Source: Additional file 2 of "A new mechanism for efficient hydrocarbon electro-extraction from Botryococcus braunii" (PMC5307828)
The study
The authors apply trains of 80 ns electric pulses (nsPEF) to cultures of Botryococcus braunii Kützing race B (NIES836), a green alga that lives in colonies held by an extracellular matrix of hydrocarbons and polysaccharides. They vary field strength, pulse rate and energy, and test the effect on the colonies and on hydrocarbon extraction.

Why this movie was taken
To watch an algal colony live under the microscope during pulse treatment; a sham-treated colony is the control (Additional file 3). The sample lies between a slide and a cover glass, between two copper electrodes 0.9 mm apart. Single panel, apparently transmitted-light colour imaging; no stain is mentioned. The caption gives 64 kV/cm, but the text links the movie to a figure with 500 pulses at 10 Hz (50 s of pulsing) and 144 kV/cm, followed to 500 s; which field applies is unsure. Frame interval, pulse start and whether the view stays fixed are not stated. Scale bar 100 µm.

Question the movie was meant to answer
Does the colony, including its cells and matrix, change during and after the pulses, and if so how and when?

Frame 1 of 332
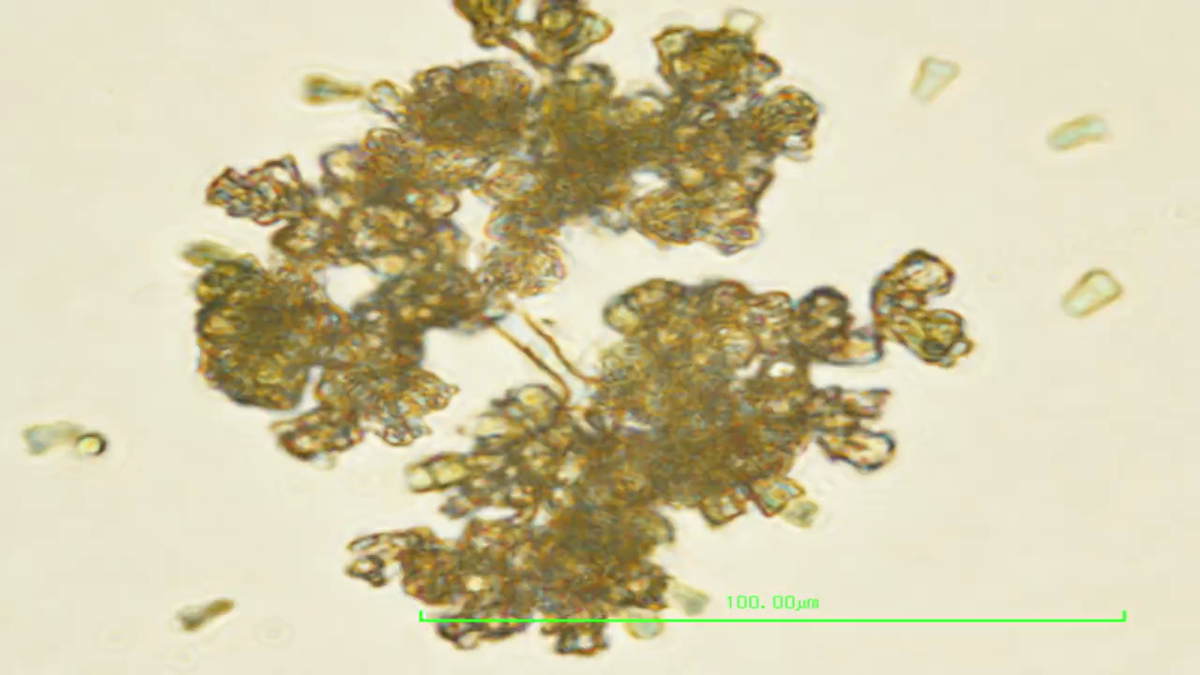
This is a colony of Botryococcus braunii, in which small, wedge-shaped cells and the cups that hold them share one extracellular matrix. From other work on race B, the cells make triterpenoid hydrocarbons, mainly botryococcenes, and deposit about 95% of them in this matrix, a network of cross-linked polymers that holds the colony together (PMC3533583). Polysaccharides on the colony surface may help keep the oil in (PMC3682974). Daughter cells stay in the matrix after division, so the colony grows into grape-like clusters.

The experiment asks whether 80 ns pulses disturb the cells, the matrix or both. Such short pulses can permeabilize membranes, including internal ones, but whether they also loosen the matrix and release oil is the open question.

The colony is still cohesive here, with densely packed clusters and scalloped margins. At those margins many units are pale, hollow outlines and only some hold green contents, so part of the colony may already be empty cups; the thick centre is too dark to judge. Two thin strands, probably drawn-out matrix, bridge its two main masses across a gap, which makes them a useful gauge of mechanical integrity. Several pale, wedge-shaped bodies lie free nearby, either detached cells or emptied cups, so some shedding came before this frame. One small, round, refractile body beside a free cell could be an oil droplet or a bubble. No widespread oil release is visible, though whether pulsing has begun is unknown.

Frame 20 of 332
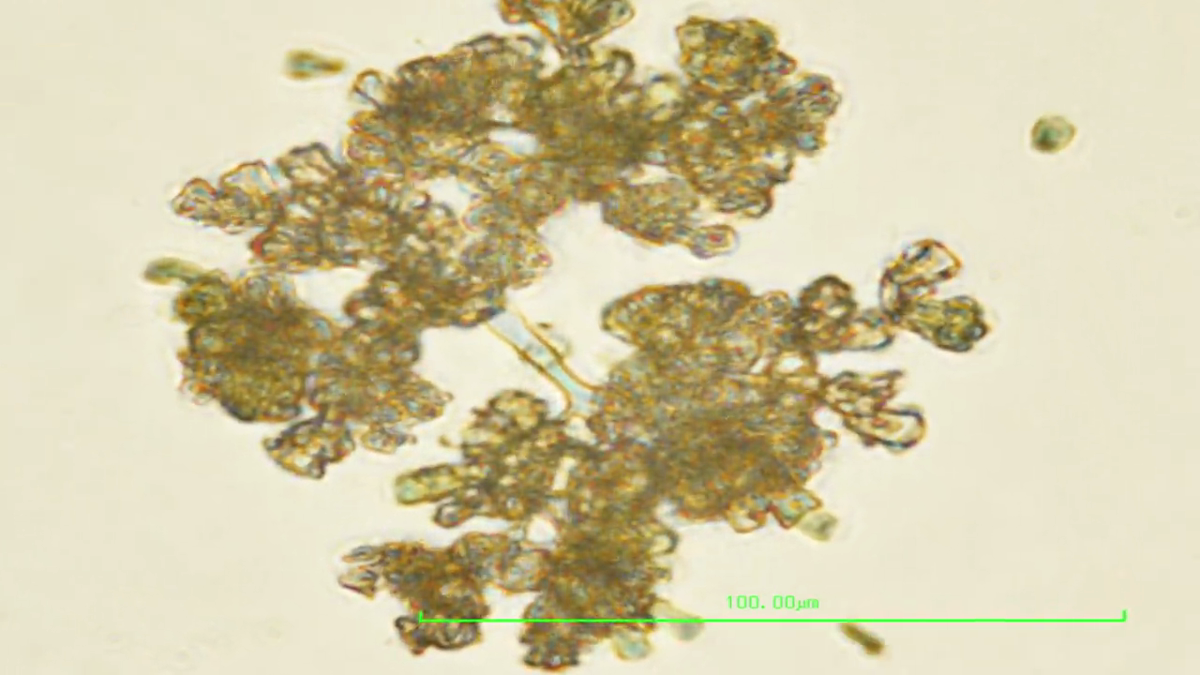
The colony is spreading gradually while staying connected. Its outer lobes have moved a few micrometres outward in several directions, and small clear gaps have opened between clusters in the upper and lower masses. Spreading in all directions argues against simple drift of the whole colony. The soft, oil-filled matrix may be flattening under the cover glass, or it may be swelling or loosening under the pulses. These frames cannot separate those causes, and a change of focus could exaggerate the gaps.

The bridge still holds, and the space between its two strands now has visible contrast. The strands are therefore more likely the edges of one thin matrix band than separate threads.

Free bodies tumble and travel along different paths, showing that the surrounding fluid is moving. A rod-shaped one emerges at the lower margin and drifts off, either newly shed or carried out from beneath. The round body I thought might be oil turned to show a wedge-like outline, so it was probably a cell or cup seen end-on. I see no clear oil release.

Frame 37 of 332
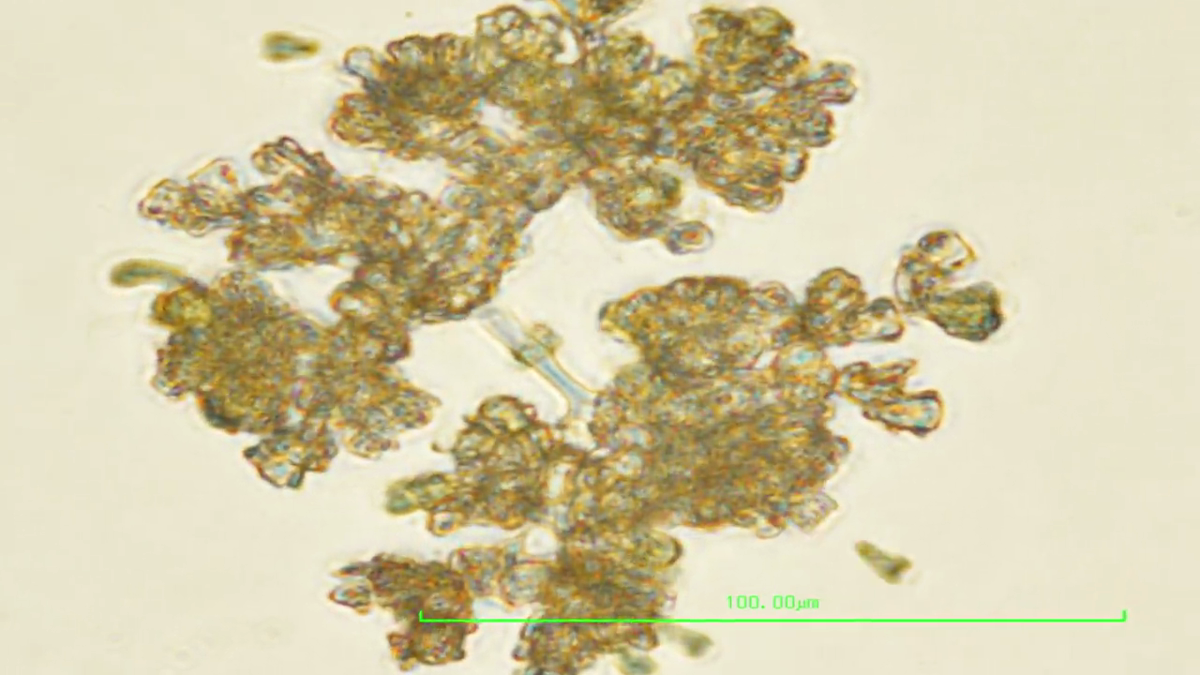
The colony keeps spreading, and its parts now move relative to one another, so the matrix seems to yield locally rather than stretch evenly. The left-hand lobes shift outward by about 4 µm, while the right-hand ones move a little less in the opposite direction. The cleft between the left arm and the upper cluster opens outward as its inner end narrows, and cups on the right margin pivot on their attachments.

Dense clusters look lighter and more granular, probably because their stacked cells are being flattened into fewer layers, although a focus change could contribute. The bridge holds and may be slightly longer. Gradual spreading fits either compression or a pulse-softened matrix.

A greenish body long attached to the lower right margin is gone, and a similar wedge lies free just beyond, so a cell or cup has probably detached. No oil droplets are evident.

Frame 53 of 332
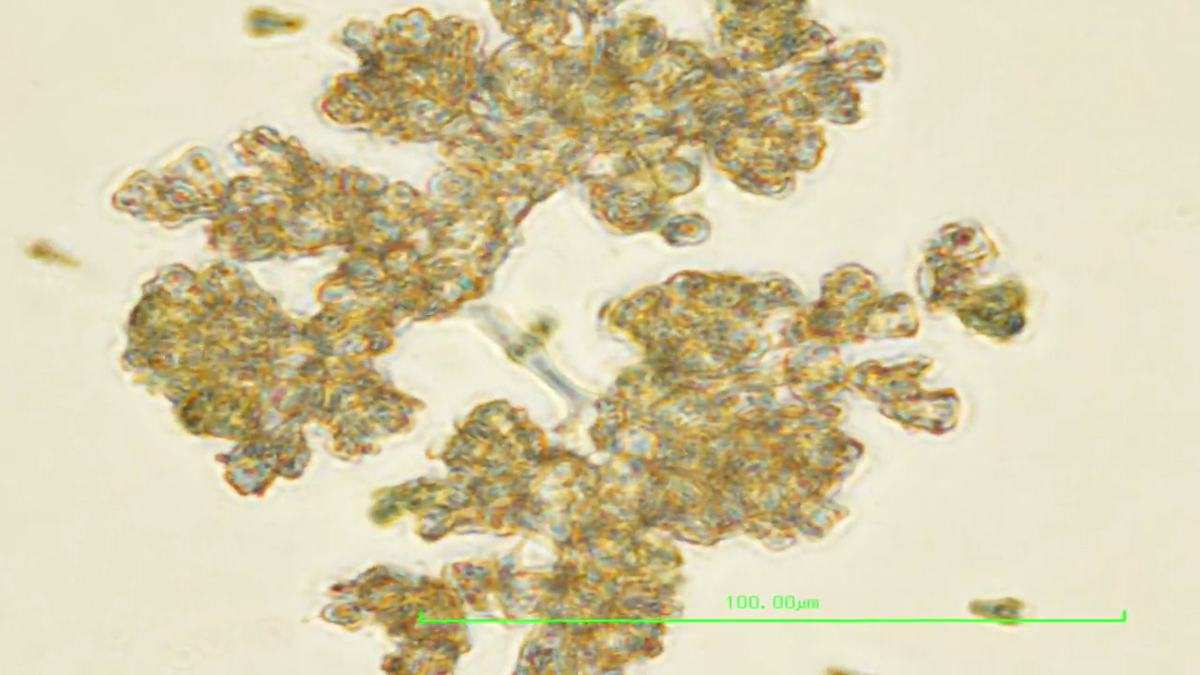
The colony is still flattening and spreading, and the latest changes look more like cells sliding past one another than matrix tearing. The outer lobes advance about another 4 µm to either side, while the facing edges of the two main masses and the bridge between them barely move. A small clear gap in the upper cluster closes, and a rounded yellow-green cell on the left lobe sinks into a smoother margin, so openings do not simply widen. Clusters lose dark overlap and show more separate cell outlines, as expected if layers thin, though focus may contribute.

Several free bodies move away from the colony on different sides, which suggests fluid is being squeezed outward from a thinning gap. This favours compression, but a pulse-softened matrix would yield more readily to it. One body appears beside the left lobe and drifts away, either shed or carried from beneath. Pigmented cells remain coloured, and I see no clear oil release.

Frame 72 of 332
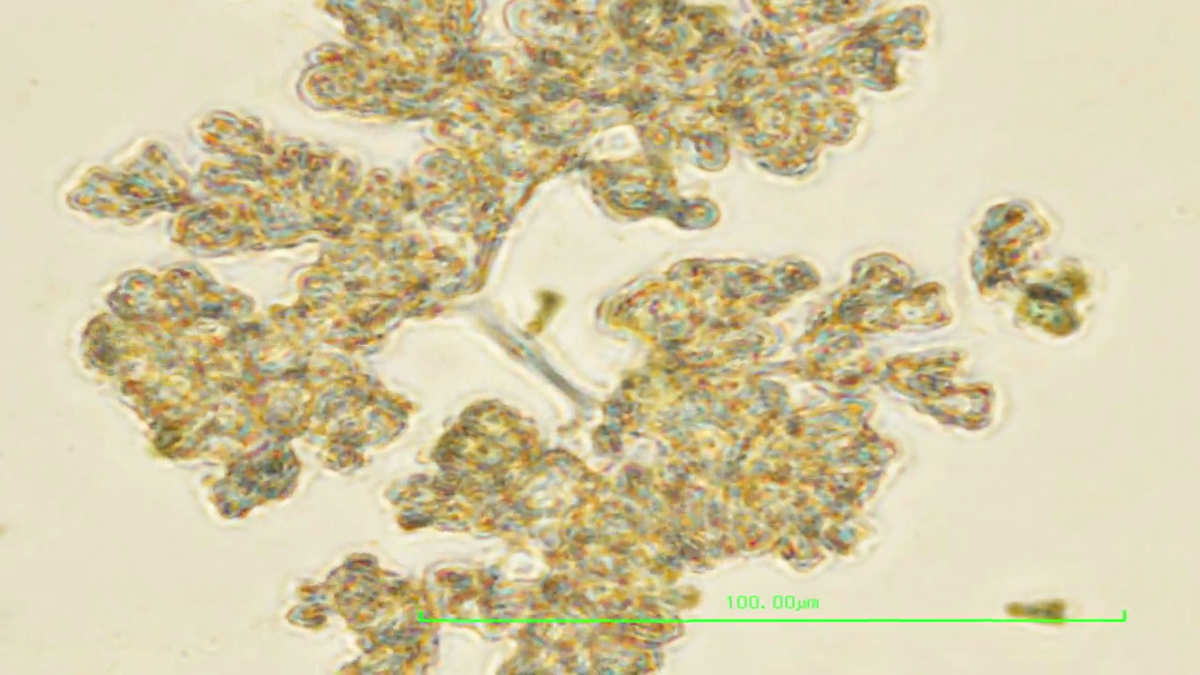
The colony is still flattening, somewhat further than over the last interval, with outer lobes now about 5–6 µm farther out on both sides. The detached cluster on the right moves about 8 µm, so its gap from the nearest lobe widens. Free bodies also travel outward, which still favours fluid squeezed from a thinning space, though a pulse-softened matrix could be yielding too.

Where the upper mass faces the cavity, cells have moved back from a continuous thin strand, and a small clear hole opens beside a pendant cluster. The strand runs into the bridge, which lengthens slightly without breaking, so this matrix is probably more tear-resistant than the contacts between the cells around it. The small body that crossed the bridge now lies mostly beside it.

A greenish body at the lower mass's left margin shrinks from view, then disappears, either shed or drawn beneath. The detached green cluster changes outline, opening or simply turning. I see no oil droplets.

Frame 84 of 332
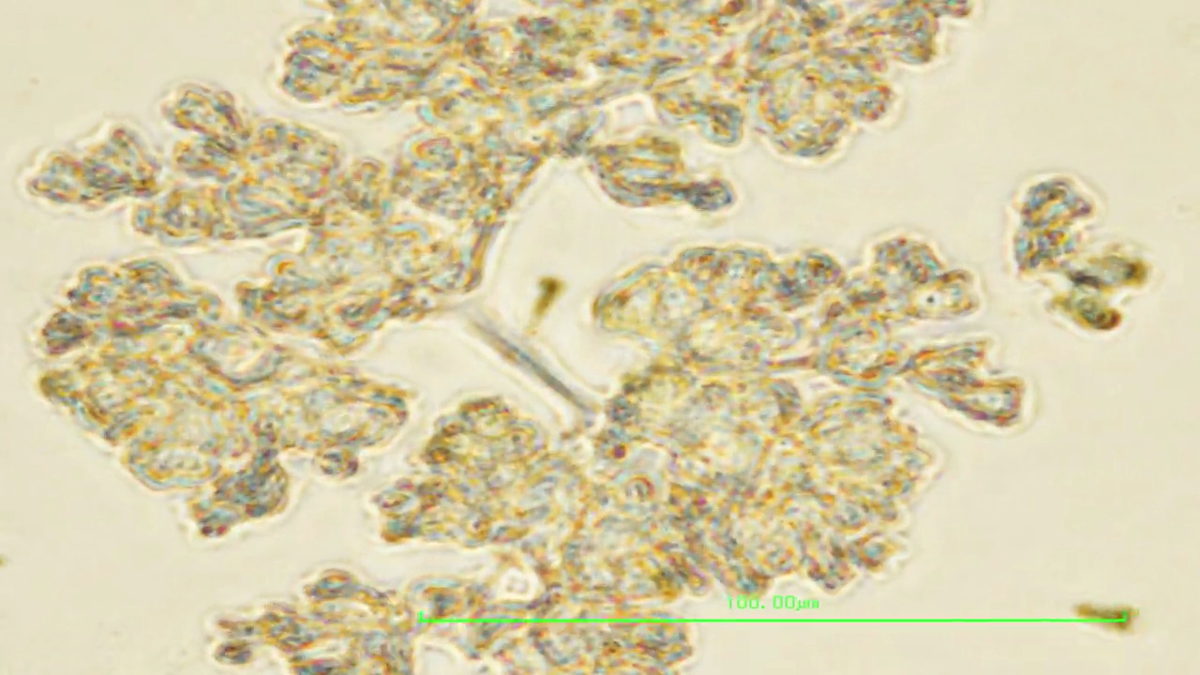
The colony is flattening faster, if frames are evenly timed: outer lobes move another 4–6 µm in 12 frames, a distance that took 19 before. Clusters become paler, with cell outlines spread over a wider area, as expected if stacked layers are thinning, though focus may add to this. The lowest left cluster swings outward about 6 µm near the end, suggesting that matrix connections pivot or slip locally.

The detached cluster and a free body to the right travel about 8–10 µm outward, and another body crosses the lower left and leaves. The small body beside the bridge hardly moves. Quiet fluid at the centre and outflow at the edges fit squeezing from a thinning gap, but do not rule out a matrix softened by pulses.

The bridge lengthens slightly and still holds, and a thin stalk to the right-hand lobes becomes clearer as surrounding cells separate. A dark dot appears inside one clear cup there, perhaps a granule or droplet coming into focus. I see no clear oil release.

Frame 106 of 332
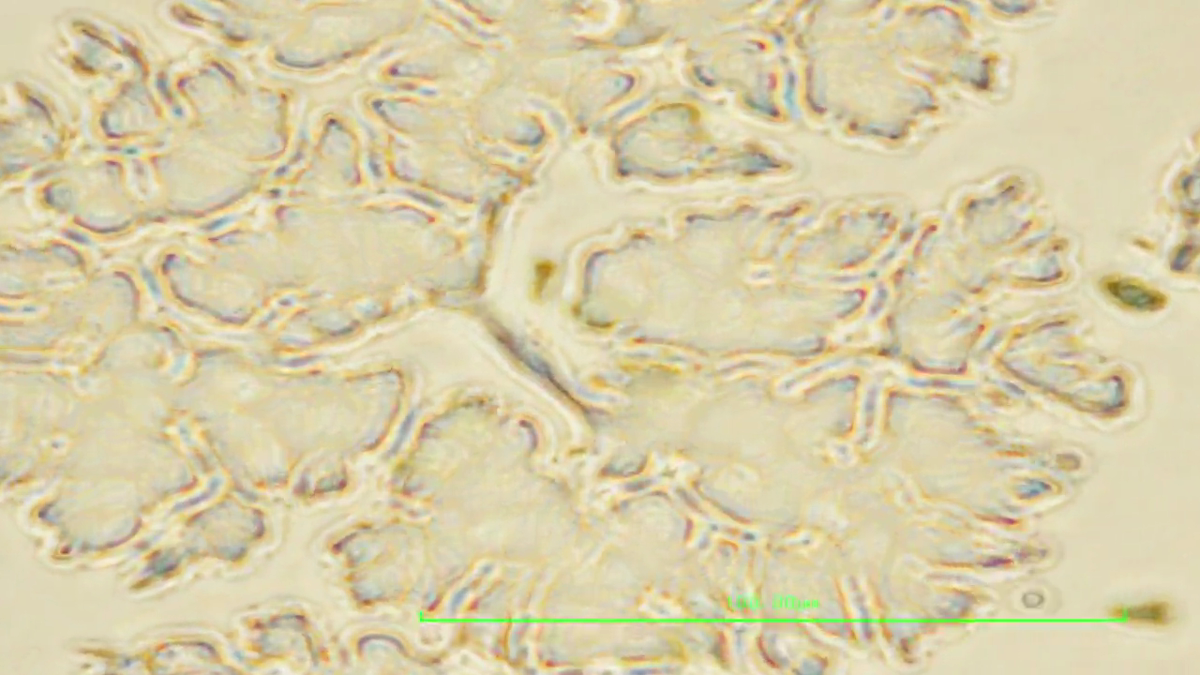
The colony now collapses into thin, pale plates, its largest change so far. Lower right lobes advance about 15–20 µm, and lobes also expand inward, turning gaps into narrow clefts. From about frame 95, cell and cup outlines fade inside the lobes while their margins stay crisp, so focus alone is unlikely. Cups and oil are probably being pressed into a continuous film, perhaps with walls merging; cells may have ruptured, but I cannot see that directly. Neighbouring lobes do not fuse freely, so a surface layer, possibly the polysaccharide sheath, may separate them.

The detached green cluster breaks up around frames 91–95. One pigmented body then stays almost fixed as the lobes advance, suggesting it is wedged between the glasses. This strengthens compression, though softening by pulses could explain the speed. The bridge holds and shortens slightly as its attached lobe moves inward.

Two small round bodies appear at the lower right margin near the end; one, ring-like, could be a first oil droplet.

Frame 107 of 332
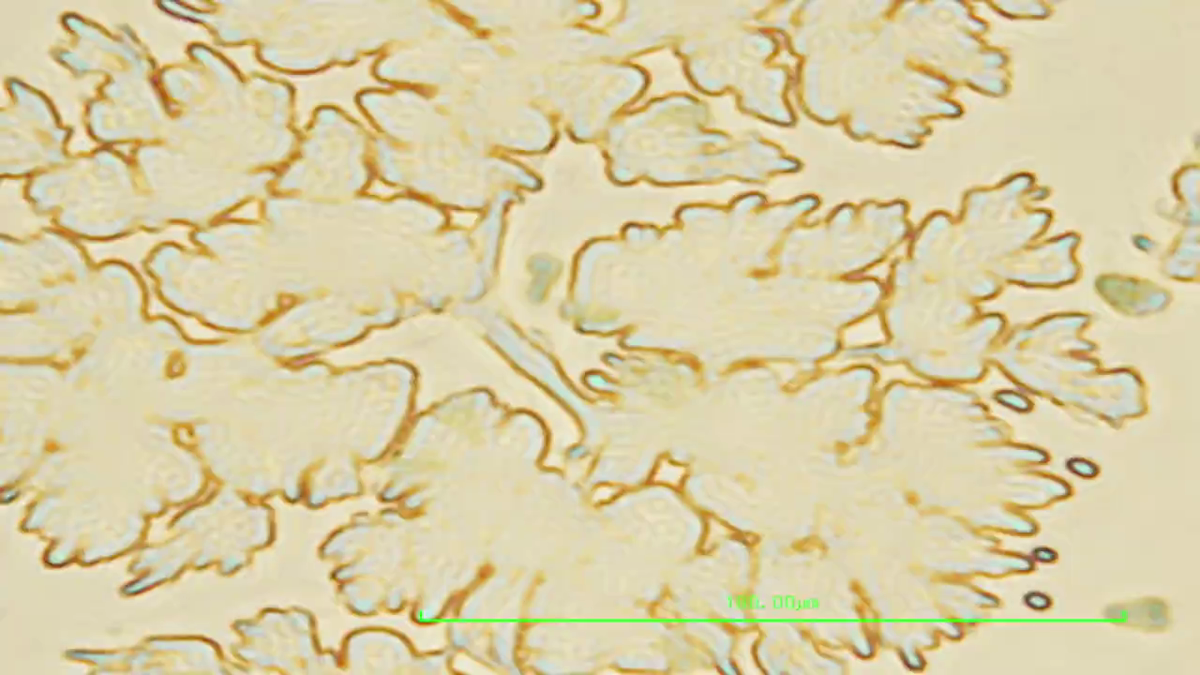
The colony is now an almost two-dimensional sheet of matrix lobes, but most of this one-frame change is optical, from a sudden refocus or a cut: pigmented free cells blur and pale while lobe margins turn into crisp single lines. The paling therefore says nothing about pigment loss.

Real movement is small and continues the flattening. The right-hand lobes advance about 2 µm, and neighbouring lobes now seem to meet along thin seams, with small clear pockets left at their junctions, probably trapped water. Even in this new focus no cups show inside the lobes, which supports a pressed, continuous film, though not cell rupture specifically. The seams suggest each lobe still keeps its own boundary, and the bridge holds.

Four bright-centred, sharply rimmed bodies stand beside the lower right lobes. Most match faint blurs already there, so they were revealed rather than just released. They could be oil droplets, but their oval outlines, resembling nearby lobe tips, also fit detached cups or pinched-off matrix.

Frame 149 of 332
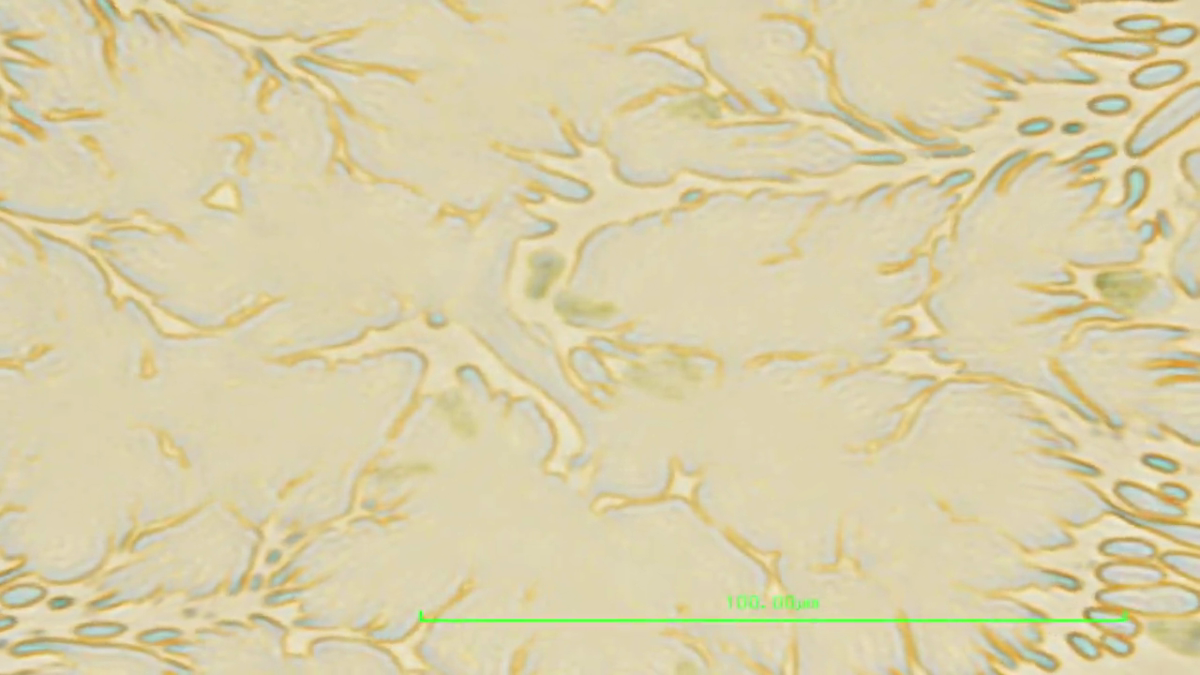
The flattened lobes spread rapidly until about frame 121, closing most of the remaining space, then recoil in abrupt steps. At frame 122 the clefts reopen within a single frame. The lobes spread again, slip back slightly at 128, spread until 134 and recoil once more at 135, after which they creep outward by a little under a micrometre on each side. This stop-and-go fits a squeezed film springing back whenever pressure eases. The pulses or unrecorded time between frames could also produce such steps; the sham-treated colony shows no recoil as abrupt as those at 122 and 135.

At the margins, lobe tips stretch into fingers and some pinch off as elongated bodies, especially along the upper cleft between lobes. This favours pinched-off matrix or oil over freed whole cups among my earlier options. Bodies drawn out in the narrow clefts become plumper and rounder when the clefts reopen, as soft, oil-rich material would, although one stays comma-shaped and may be caught on the glass or a neighbour.

Several greenish bodies keep their places and pigment as the film moves around them; the right-hand one splits the advancing edge. They are probably intact cells or cell remnants trapped between the glasses. The bridge's upper arm merges into the left lobe, while its lower arm persists as a broader band.

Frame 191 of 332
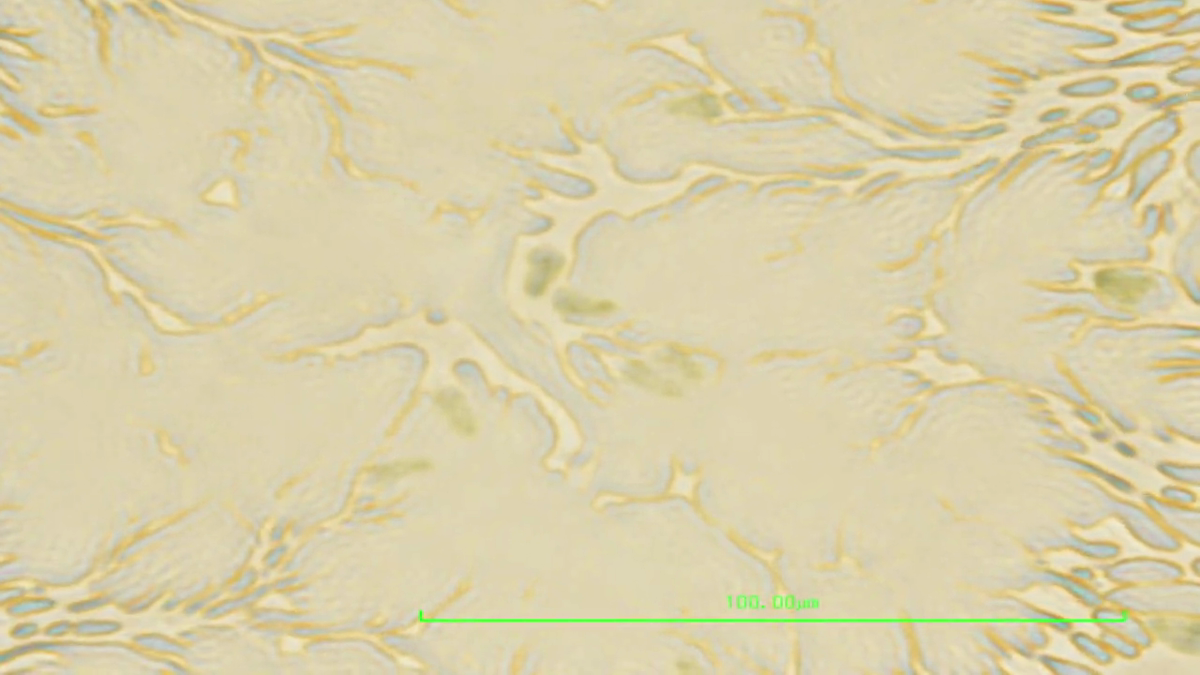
The flattened colony creeps outward by less than half a micrometre more, until about frame 170, and then nearly rests; its large lobes, remaining clefts and central matrix bridge barely move. Activity is now mostly among the pinched-off bodies in the outer clefts. In the upper right cleft, several move inward and crowd together by about frame 163. A larger, paler one forms or spreads among them by about frame 170, pressing against its neighbours before shifting outward. Water shifting in the narrow channels probably carries them.

Some bodies now fuse. In the lower right cleft, two elongated bodies lying end to end become one larger body between frames 182 and 183, and a new small body appears behind it by about frame 186. Others only press together and deform. The comma-shaped body straightens and lengthens beside a neighbour. Fast merging after long contact is how oil drops behave once the water film or coating between them breaks, so these bodies are probably liquid and oil-rich, with at most a thin surface layer.

Trapped pigmented cells or remnants keep their places and colour; their sharper outlines and the bodies' paler interiors probably reflect focus. Retained pigment does not establish that the cells are alive or their membranes intact.

